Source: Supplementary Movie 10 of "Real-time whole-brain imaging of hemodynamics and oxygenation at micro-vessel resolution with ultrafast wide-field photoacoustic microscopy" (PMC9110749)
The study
The authors build a fast dual-wavelength (532 and 558 nm) photoacoustic microscope and image cortical vessels of living, isoflurane-anaesthetised C57BL/6 mice through a cranial window, under low oxygen, a vasodilator drug, or ischaemic stroke.

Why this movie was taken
It is a close-up from the stroke experiment. The left carotid was permanently tied; the right was clamped for about 9 min, then released. Contrast is label-free, from haemoglobin. Top left: 532 nm photoacoustic signal (grey, vessels bright), with Vessel 1 (yellow) and Vessel 2 (green) marked. Top right: oxygen saturation of haemoglobin (sO2) in colour; no colour bar is shown, but red is probably high and blue low. Bottom: plots of diameter (left) and sO2 (right) of the two vessels, % of baseline. The clock gives seconds after right carotid release, 330 to 1467 s, about 3 s per distinct frame. Scale bar 100 µm. "SD" in the label means spreading depolarization, a slowly travelling depolarization of neurons and glia.

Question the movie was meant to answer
Do vessel diameter and blood oxygenation in this small region change over time after release, and do the two vessels behave alike?

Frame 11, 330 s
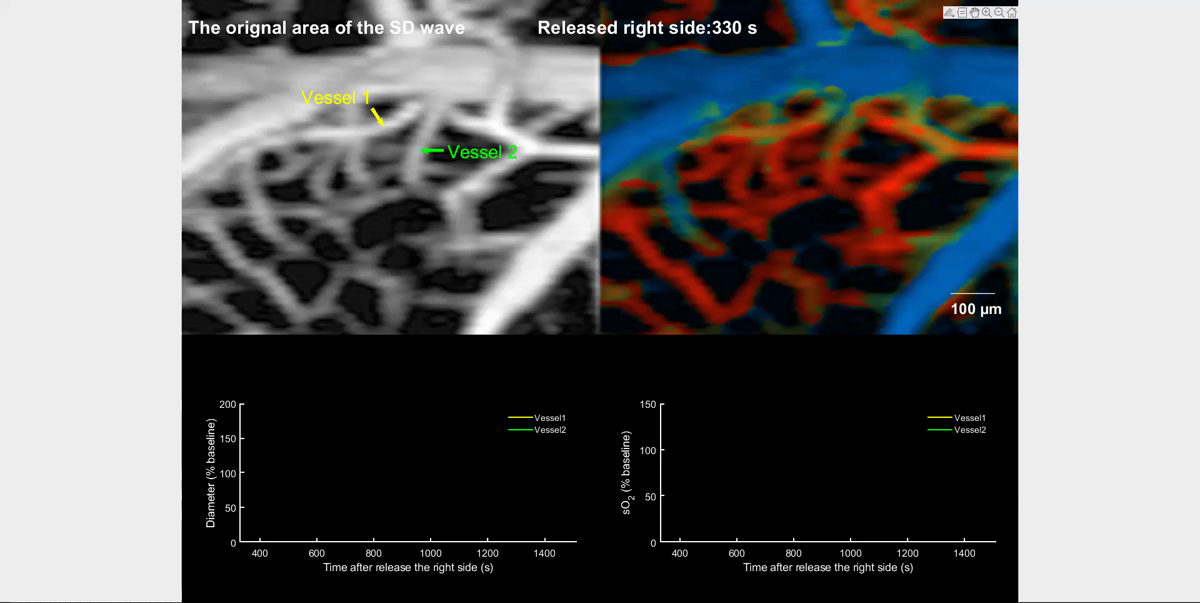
This is the surface circulation of a living mouse cortex, seen through the haemoglobin in its red cells. The 532 nm signal mostly follows total haemoglobin, and comparison with 558 nm gives the oxygenated fraction. Normally, arterioles deliver oxygen-rich blood, neurons and glia extract the oxygen across capillaries, and venules collect the depleted blood. Smooth muscle and pericytes set vessel calibre to match supply to demand.

With the left carotid tied, this cortex depends on the reopened right carotid and on collaterals through the circle of Willis. The movie asks whether the small vessels hold their calibre and oxygenation after reperfusion. The label marks this as where a spreading depolarization begins. Such a wave dissipates ion gradients, and in other work the pumping needed to restore them raises oxygen demand, while injured vessels may constrict rather than dilate.

At 330 s the network is blood-filled and the oxygen gradient is intact: the two wide trunks carry low sO2, so are probably veins, while most of the fine mesh between them is high. Vessels 1 and 2 lie beside the upper trunk, with intermediate to high sO2; overlap with the trunk may lower apparent values there. The plots are still empty, and one frame cannot show depolarization or flow.

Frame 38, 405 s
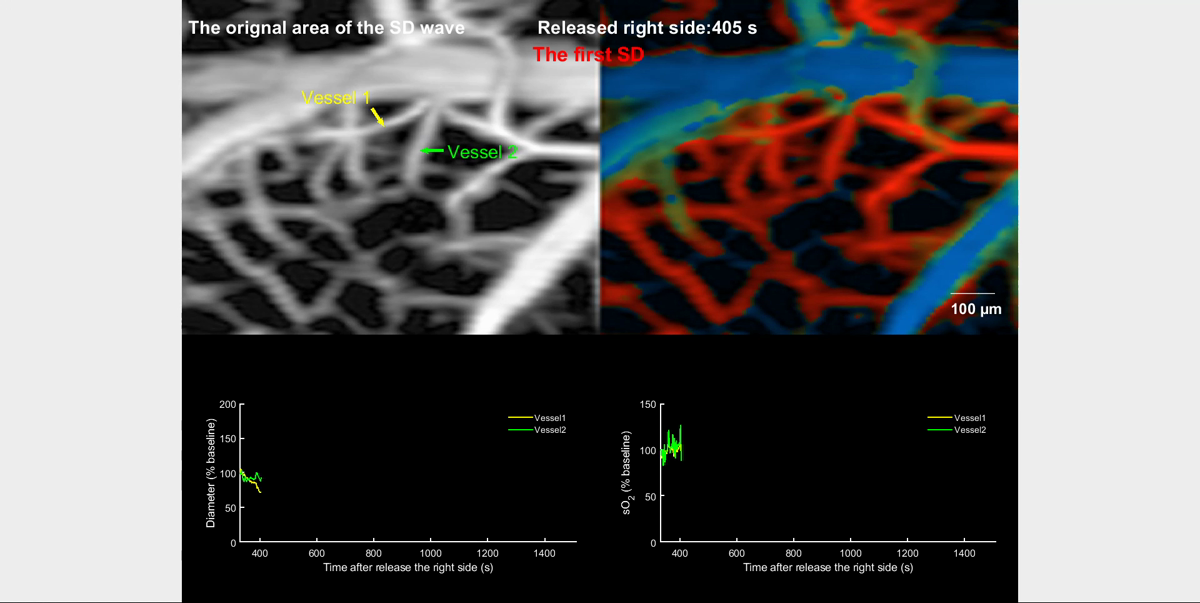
The small vessels begin to constrict as the annotated first spreading depolarization arrives, while their blood stays well oxygenated. Vessels 1 and 2 first drift together to about 90% of baseline. Around the time the SD label appears (by 393 s), Vessel 1 narrows faster, to roughly 70% by 405 s, while Vessel 2 holds near 90%. The high-sO2 branch beside them and parts of the mesh also thin, so this is probably a local vascular response, although sharper focus could exaggerate it.

Depolarization itself is invisible here. In other work, potassium released by depolarizing neurons and glia can depolarize arteriolar smooth muscle, letting in calcium and driving contraction; Vessel 1 may be more contractile or reached earlier.

sO2 rises across the mesh before the label, including in Vessels 1 and 2, and the trunk margins are less deoxygenated by 405 s. The plotted traces fluctuate around 100%, with spikes in Vessel 2. Continued reperfusion or low extraction could explain this; no oxygen shortfall shows yet.

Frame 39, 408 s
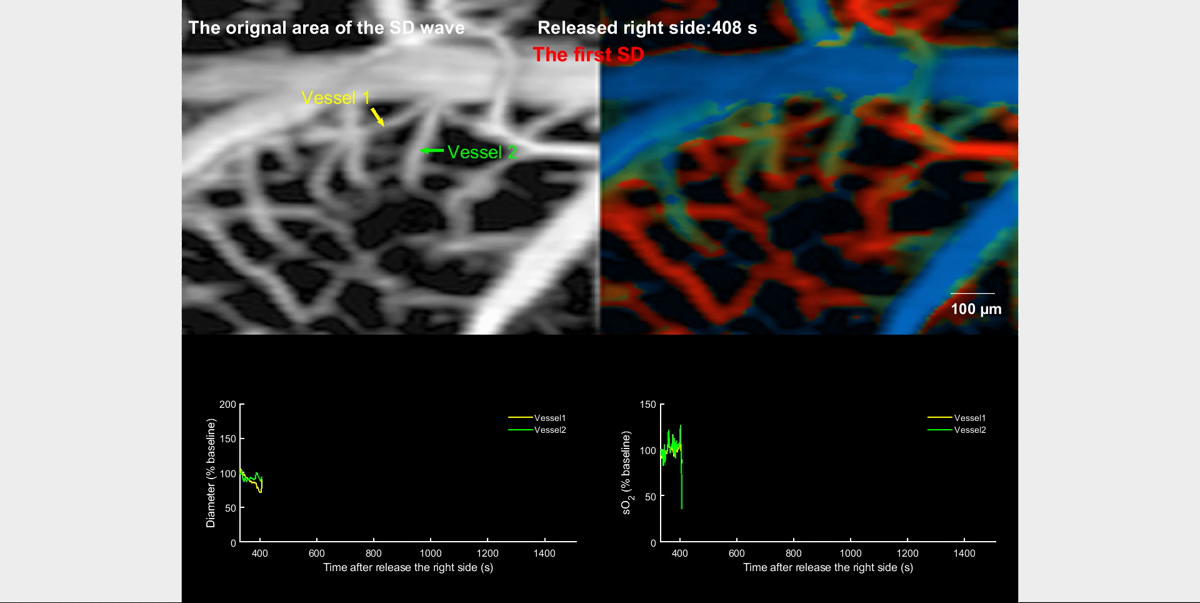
Blood in Vessel 2 abruptly loses oxygen, just as fine vessels around it begin to lose their blood. Its sO2 falls to roughly 35% of baseline within one 3 s step, far beyond its earlier fluctuations. By the same frame Vessel 1 has lost about 30% of its earlier signal, as has the link between the stout branch to the right and a bent branch below it, and the mesh segment below Vessel 2 nearly half. Vessel 2 itself, the stout branch and the trunks stay filled, so softer focus alone does not explain the fading; small feeding vessels are probably constricting.

Neighbouring branches that join the upper trunk shift to intermediate sO2 too, as do mesh vessels where they meet the lower trunk, while the stout branch and much of the mesh stay high. Incoming blood therefore still appears oxygenated, and the loss is probably local: slower flow through constricting vessels giving longer for extraction, cells drawing more oxygen to fuel Na⁺/K⁺ pumps, or both. The pattern hints that Vessel 2 and its neighbours are venules, where extraction would show first.

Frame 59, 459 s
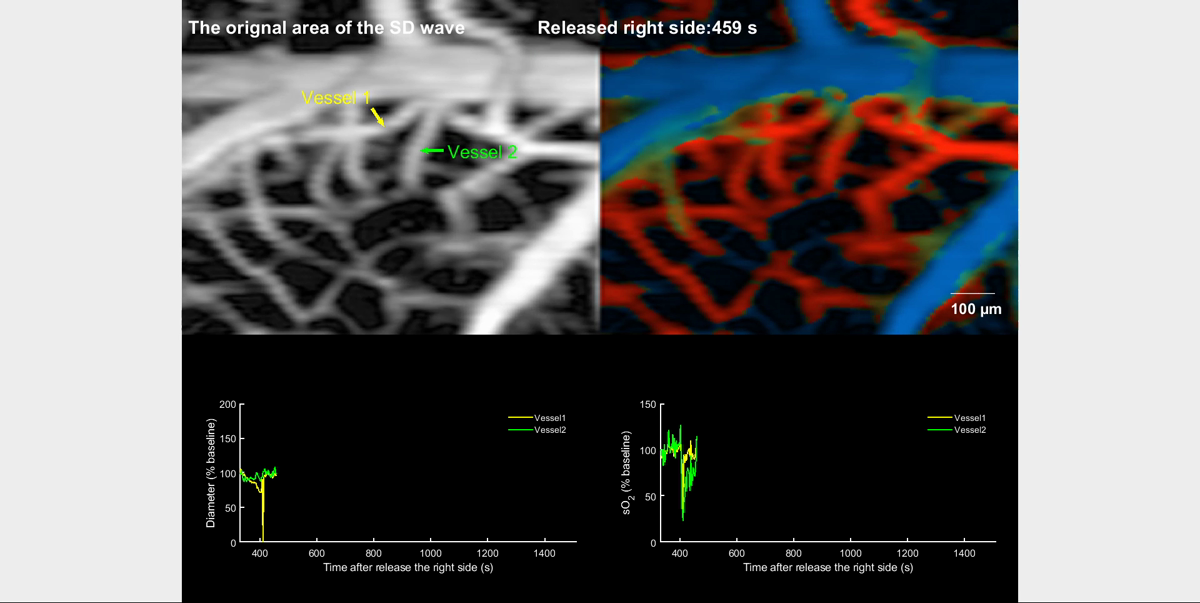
The first depolarization is accompanied by a brief closure or emptying of small vessels that spreads outward; they reopen within seconds, but their oxygen recovers more slowly. At 411 s Vessel 1's blood signal is largely gone and its diameter reads zero, the mesh segment below Vessel 2 vanishes, and the stout branch is cut off from the bent branch. Vessel 2 and the trunks stay filled, so the zero is a real loss of blood, by constriction or loss of red cells. The stout branch is dimmest at 414 s, and the vessel crossing the upper trunk then fades, its part beyond the trunk reaching its minimum near 430–435 s. In other work, active constriction can travel across cortex with the depolarization (PMC9259535); this order fits that.

Vessel 1 and the link refill by 417–420 s, the mesh more slowly. Vessel 2's blood reaches its lowest sO2, about 25%, at 411 s. Vessel 1's sO2 also dips, but is near baseline by about 435 s, whereas Vessel 2 lags at roughly 50–85% until about 453 s with its calibre held. Sustained pump-driven extraction or slow inflow from elsewhere probably explains that deficit.

By 459 s Vessel 2 and its neighbours return to high sO2. That last step is abrupt, so it needs confirmation.

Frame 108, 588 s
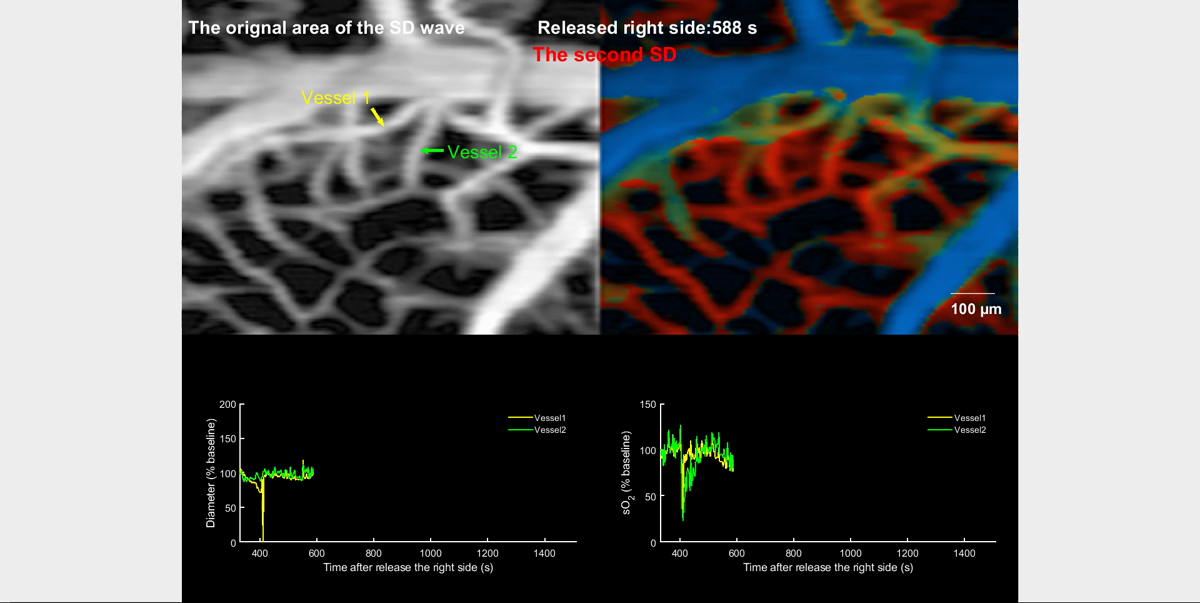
The recovery from the first depolarization holds for over a minute, and then oxygenation slips again before the second is annotated. Vessels 1 and 2 stay near 100% of baseline sO2 until about 540 s, confirming the return seen at 459 s, then decline together to roughly 80% by 588 s, when the second SD label is present. Both diameters stay near 95–105% apart from a brief spike, so local narrowing does not explain the fall. This is a slow slide, unlike the abrupt loss at 408 s.

The stout branch, which kept high sO2 last time, now drifts to intermediate values along with vessels bordering the upper trunk, while much of the finer mesh stays high. That weakens my reading of this branch as the oxygenated supply: a feeder should not carry less oxygen than its dependents, so it may drain, or the mesh may have another source. Reduced upstream inflow or rising extraction could explain the decline. In other work, such a mismatch can trigger depolarization in ischaemic cortex, but this movie shows only the order.

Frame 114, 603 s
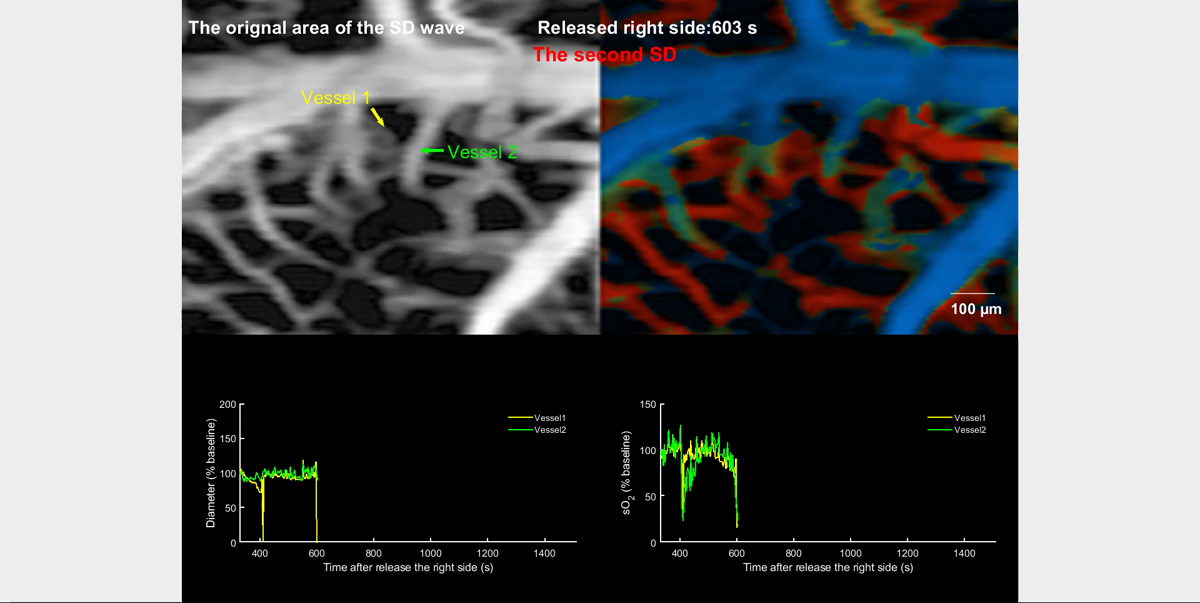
The second depolarization is again accompanied by an abrupt loss of blood from part of the small-vessel network. The mesh segment below Vessel 2 fades first, to about two thirds of its signal by 597 s; Vessel 1 halves by 600 s and is gone by 603 s, its diameter trace dropping to zero, as the stout branch loses its link to the bent branch. Vessel 2 and the wide trunks stay clearly visible, so defocus alone cannot explain this. Vessel 1 has probably constricted to near closure or emptied of red cells.

Vessel 2 drops to nearly half of baseline sO2 by 597 s with its calibre held, before Vessel 1 is lost but in the same step in which the mesh fades. Whether slowed inflow or rising extraction comes first therefore cannot be told at 3 s per frame. Vessel 1's later plunge to about 15% may only be residual signal from its site.

The stout branch loses about a third of its signal yet returns to high sO2, as the bent branch below it loses oxygen. Perhaps it is a constricting arteriole that delivers too little blood downstream, though weak signal makes its sO2 less certain.

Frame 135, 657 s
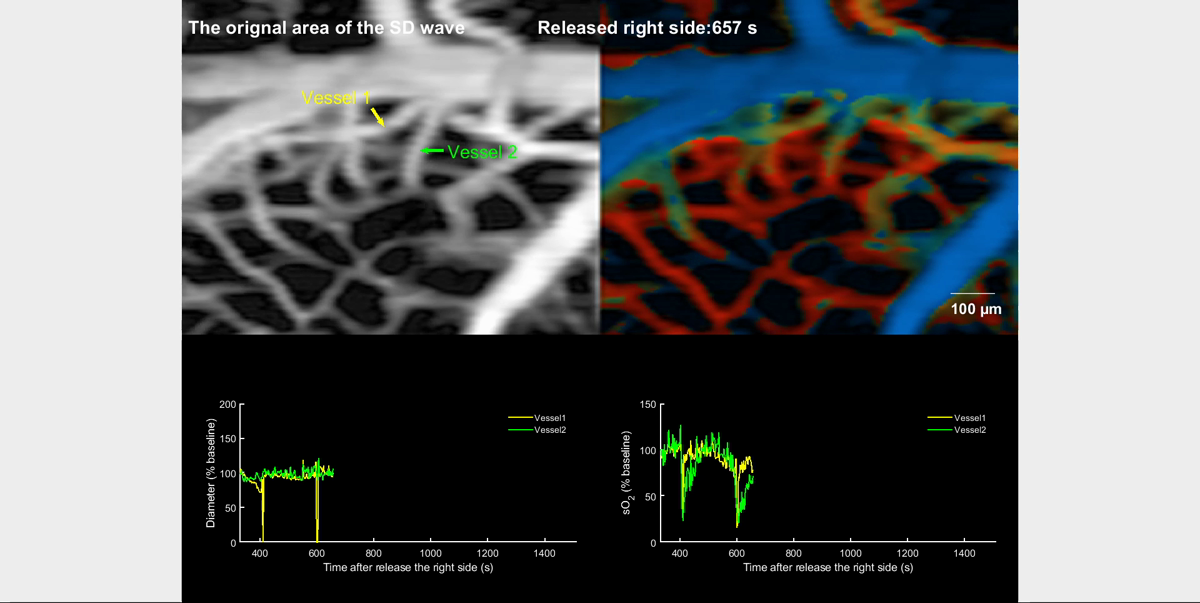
Most small vessels refill within seconds of the second depolarization, while oxygen again lags behind calibre. Vessel 1 reappears by 609–612 s and the missing mesh by 612–615 s, and both diameters hold near 100% of baseline. The vessel crossing the upper trunk does the reverse: it fades as they return, is faintest near 615 s, and regains about 90% of its signal only by 640–655 s. The constriction has thus moved outward, as in the first episode. Reopening along the same paths argues against a lasting clot; it fits relaxing smooth muscle or pericytes, or returning inflow that pushes red cells back in.

Vessel 1's sO2 rebounds once it refills, to roughly 80–90%, so its extreme low was probably partly residual signal. Vessel 2 climbs slowly from its trough to about 70% by 657 s, repeating the first episode and suggesting continued pump-driven extraction, slow flow, or both. Vessel 1 then slips below 80%, so recovery is incomplete.

The stout branch brightens as it refills, yet drifts to intermediate sO2 by 657 s while much of the mesh stays high. That weakens my arteriole reading of this branch at 603 s; it may drain the tissue, or carry less oxygenated inflow while other vessels feed the mesh.

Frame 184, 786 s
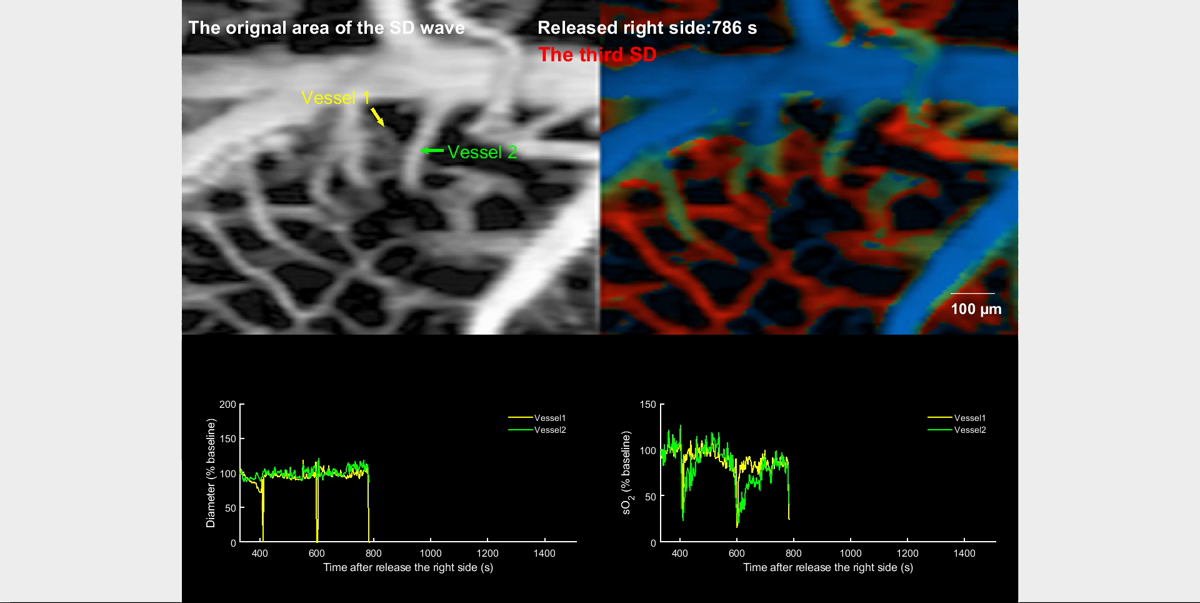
A third depolarization is accompanied by another sudden emptying or closure of the same small vessels, this time after oxygenation had largely recovered. Vessel 2's sO2 climbs to roughly 80–90% of baseline by about 700 s, dips to 65–80% near 715 s, and then joins Vessel 1 at roughly 85–95%. The bent branch also regains high sO2, so supply was again close to meeting demand, with the mesh still filled when the third SD label appears at 750 s.

Vessel 1, the mesh below Vessel 2 and the link between the stout and bent branches all lose about half their signal by 783 s and nearly all by 786 s; Vessel 1's diameter reads zero. Its plotted sO2 of about 25% may again be residual signal. Vessel 2 stays blood-filled but shifts to lower sO2, within the same step, so neither change clearly leads. No long oxygen slide precedes this episode, so the decline before the second is not a required prelude.

The stout branch begins to narrow and turns high in sO2 as its link to the bent branch vanishes. This repeat revives my arteriole reading: constriction probably cuts inflow downstream, whereas a draining vessel should lose oxygen.

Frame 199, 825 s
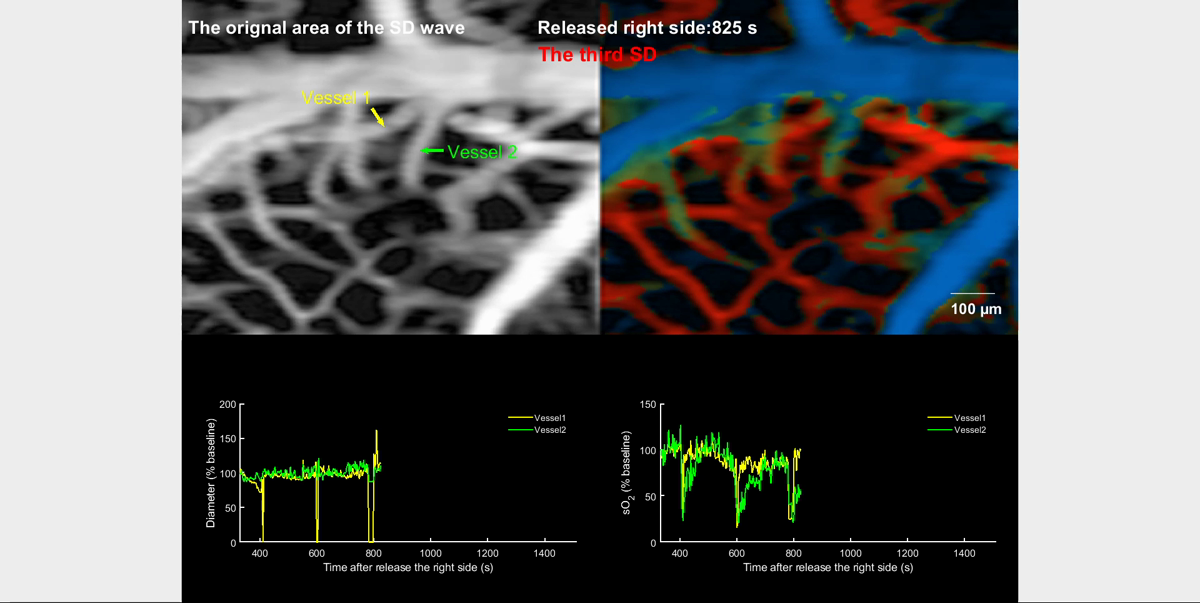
Vessel 1 reopens after a longer closure than before, while constriction moves outward and Vessel 2 again stays short of oxygen. Vessel 1's blood signal is missing from about 786 to 801 s, about three times as long as earlier, although one scan is repeated through 792 s. It returns by 804 s with sO2 near 100%, supporting the idea that its extreme low was residual signal. Its diameter then spikes to about 160% and its signal sags again near 813 s, so the spike is probably an unstable width measurement in a partly refilled vessel.

The stout branch is narrowest at 798 s, and the part of the crossing vessel beyond the upper trunk nearly vanishes at 810–813 s, roughly 25 s after Vessel 1. This order repeats the earlier episodes and fits contraction spreading outward.

Vessel 2 reaches its trough near 798 s, partly rebounds, then slips to about 50% with its calibre held. This again suggests continued extraction or slow flow, as expected of a venule.

The stout branch widens and reconnects with the bent branch while keeping high sO2, strengthening my arteriole reading. Yet the crossing vessel stays faint, and mesh below Vessel 2 remains dim, so reperfusion is patchy.

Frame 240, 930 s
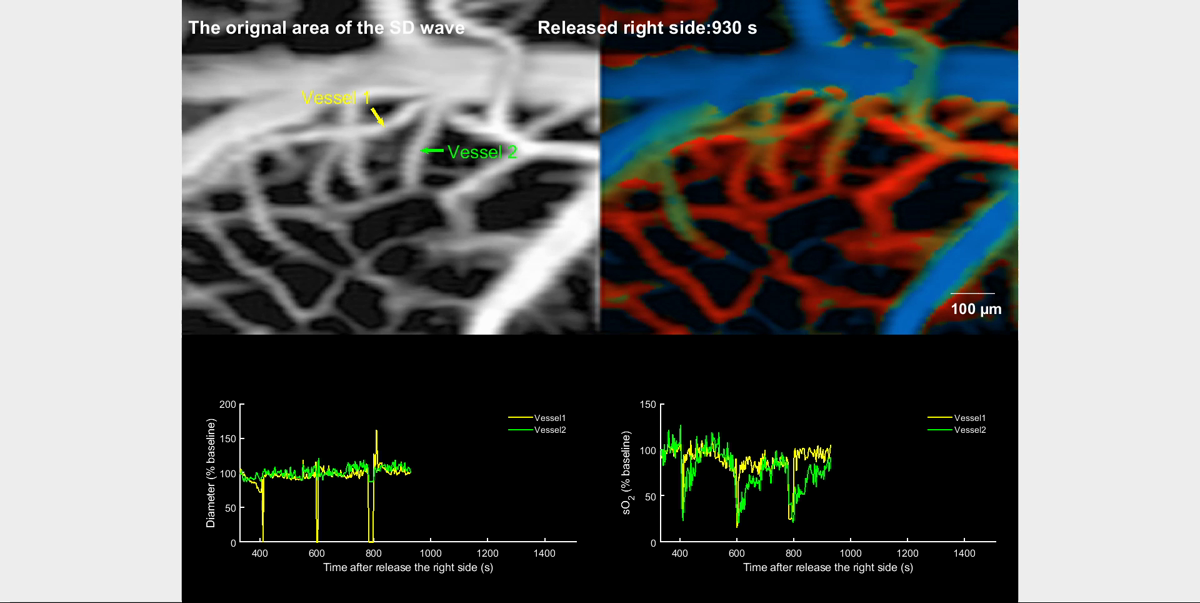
The microcirculation is recovering from the third depolarization, and the vessels that stayed shut are now reopening. The vessel crossing the upper trunk is faintly back by 861 s and distinct by 894–930 s, and the mesh below Vessel 2 refills. Return along the same paths again fits reversible constriction more than lasting clots, although a transient plug could also clear. Its course across the trunk suggests an arteriole, but its intermediate sO2 may be lowered by overlapping venous signal.

Vessel 2's sO2 climbs unevenly from about 50%, with a setback near 890 s, to roughly 90% by 930 s, while Vessel 1 stays near 100% and both calibres hold slightly above baseline. The bent branch regains high sO2 and the lower trunk's margins become less deoxygenated, suggesting that supply again exceeds extraction.

Vessel 2 needed about 50 s, then 100 s, and now about 130 s to recover. Each depolarization may leave a longer debt, through slower pumping, poorer reflow, or both.

